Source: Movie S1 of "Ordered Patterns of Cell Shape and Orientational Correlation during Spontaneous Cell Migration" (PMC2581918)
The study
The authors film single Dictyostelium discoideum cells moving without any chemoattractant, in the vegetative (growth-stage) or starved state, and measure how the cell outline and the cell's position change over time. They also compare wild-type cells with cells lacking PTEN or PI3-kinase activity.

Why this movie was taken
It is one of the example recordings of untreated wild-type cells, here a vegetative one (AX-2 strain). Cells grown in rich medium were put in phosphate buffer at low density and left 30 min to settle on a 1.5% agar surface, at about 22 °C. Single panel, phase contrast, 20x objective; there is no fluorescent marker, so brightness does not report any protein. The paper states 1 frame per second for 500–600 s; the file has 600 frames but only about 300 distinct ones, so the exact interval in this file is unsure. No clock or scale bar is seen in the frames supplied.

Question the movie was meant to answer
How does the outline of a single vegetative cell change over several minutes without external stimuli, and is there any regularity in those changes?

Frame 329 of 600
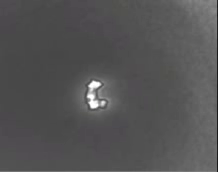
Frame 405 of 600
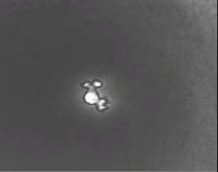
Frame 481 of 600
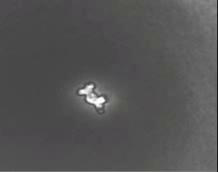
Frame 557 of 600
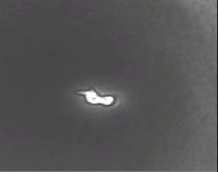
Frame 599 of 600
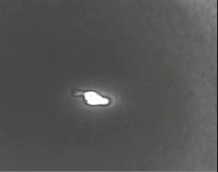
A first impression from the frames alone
Both opposed ends keep the prong on the same rotational side, turning the cell axis one way. Seen: the side tip replaces the square base. Later a new lobe protrusion replaces the old far tip, while the head keeps its outer arm and loses the inner one. Each replacement turns the axis in the same sense, and the two ends turn together with almost no travel. Independent choices at each end would often bend the cell instead of rotating it. Inference: the ends may be coupled through membrane tension, a global Ras/PIP3 pattern rotating round the cortex, or a mechanical tendency to stay straight. It is one turn in one cell with only a few choices, so chance is a serious alternative.

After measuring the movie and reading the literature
Both ends of a crawling amoeba swing round
In one unstimulated amoeba the long axis turned by about 78 degrees almost in place as prongs at its two opposite ends were replaced, on the same rotational side in four of five contests, but chance explains this count and no link between the ends is shown.

The necessary tests come out against the strong claim or cannot be run. In this one cell, prong choice favours one rotational side in 4 of 5 contests (p=0.19). The net turn is within a random-sign walk of the cell's own steps (p=0.12-0.20), and the sideways movements of the two ends within the window are uncorrelated (r=0.09). A test over many cells, or with a signalling reporter, is not possible with this movie.

What is seen is real. A wild-type vegetative Dictyostelium cell with protrusions at both ends turns its axis from 92 degrees at frame 308 to 169 at frame 547, with 4.9 px net travel against a length of 29-38 px. The start and end survive threshold changes; the path between is less certain. The only brightness jump lies outside the event.

The contests begin with a side tip replacing the lower end's base. The head keeps its outer arm twice. The exception is the fork of the lower lobe near frame 393, where the clockwise prong leads until about frame 476 before the other takes over.

The ends do not turn together throughout. First the lower end swings 51 degrees and the head 1, bending the cell by 43 degrees; the lower end then swings back 19 while the head moves 7; then the head moves 33 and the cell straightens. Only in frames 476-557 do both turn similarly, 23 and 31 degrees. Leading by one end and later alignment is my reading; its cause is untested, and bend did not predict the head's later turning.

Some results point to coupling: 10 of 13 same-sense steps in the selected window and a body-centred correlation of 0.36 (p=0.03). The latter is unreliable, because a pten- cell described as random gives 0.50. One other movie of five, S3, shows a similar clockwise turn with two small contests.

The source already plots two opposite outline bands turning together in vegetative cells, in Fig 3B and Fig 5B. It is the nearest known result; it leaves only the prong-level description as new. Rotating Rac1 dipoles and forks in which one arm retracts are also known. The head's repeated side choice runs against the usual alternation, but is two events.

My conclusion is ordinary fork turnover giving a slow turn of a known kind, in one cell. Chance, signalling and mechanics cannot be separated here.

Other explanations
(a) Chance agreement of independent ends, about 20%. For: 4 of 5 contests (p=0.19), net turn within a random-sign walk (p=0.12-0.20), r=0.09 in the window. Against: 10 of 13 same-sense steps, 8 of 8 positive 30-frame axis steps in the chosen window. The lab-frame test had 81% power at true r=0.5 in simulation with n=23, so moderate coupling would usually have been seen, weak coupling not.
(b) Rotating two-lobed signalling pattern (Rac1, Ras/PIP3), about 10%. For: rotating Rac1 dipoles in vegetative cells; shape bands and F-actin correlate in one vegetative cell; ordered patterns are lost or rare without PTEN or PI3K. Against: no reporter in this movie; opposed and sequential end motion at 308-405 is not rigid rotation.
(c) Membrane tension as the cause of the shared side, under 5%. It can suppress competing fronts (abstract only) but carries no left/right sign (inference). Untested here.
(d) Artefact, under 3%: no jump in the window, start and end angles hold across thresholds, prongs visible by eye.

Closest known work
Nearest: PMC2581918 (source, opened). Same: one-way turning of both ends of an elongated vegetative outline (Figs 3B, 5B). Different: individual prongs not followed. What is left as new is only the prong-by-prong description in one cell.
PMC11658709 (passages opened): rotating Rac1 dipoles in vegetative cells, 3 of 85 and 8 of 93 cells. Same two-domain rotation; differs in measuring Rac1, not forks.
PMC2668753 (passages opened): Y-shaped splits, one arm later retracted (about 10% of splits). Same elementary event; differs in not comparing opposed ends in the passages read.
PMC2920832 (passages opened): wild-type alternation 0.74, split angle 62 deg; the head here chose one side twice.
PMC4900667 and PMC10150694 (abstract openings only): tension as long-range inhibitor and competing fronts, both in neutrophils.

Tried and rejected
Lab-frame end coupling at 20-frame lag: main 0.21 (p=0.17), S3 0.42 (p=0.022), S5 0.60 (p=0.028, poor masks), S2 -0.76, S4 -0.89, S7 -0.54; six movies tested without correction, and travel moves both ends alike, which pushes it negative. At 40 frames: main 0.24 (p=0.23), S3 0.42 (p=0.12), S5 -0.83 (n=3).
Body-centred coupling: main 0.36 (p=0.03), S2 0.82, S3 0.57, S7 0.50; rejected as evidence because ends are picked along a shared axis and the pten- cell scores as high.
Bend as predictor: main head -0.05, lower end 0.48; S7 head -0.37.
Net turn against a random-sign walk: p=0.12-0.20.
Match to Fig 2B cell 1: not established. Turn rate not claimed: frame interval uncertain (about 20 deg/min at 1 s per file frame, about 39 at 0.5 s, by arithmetic).

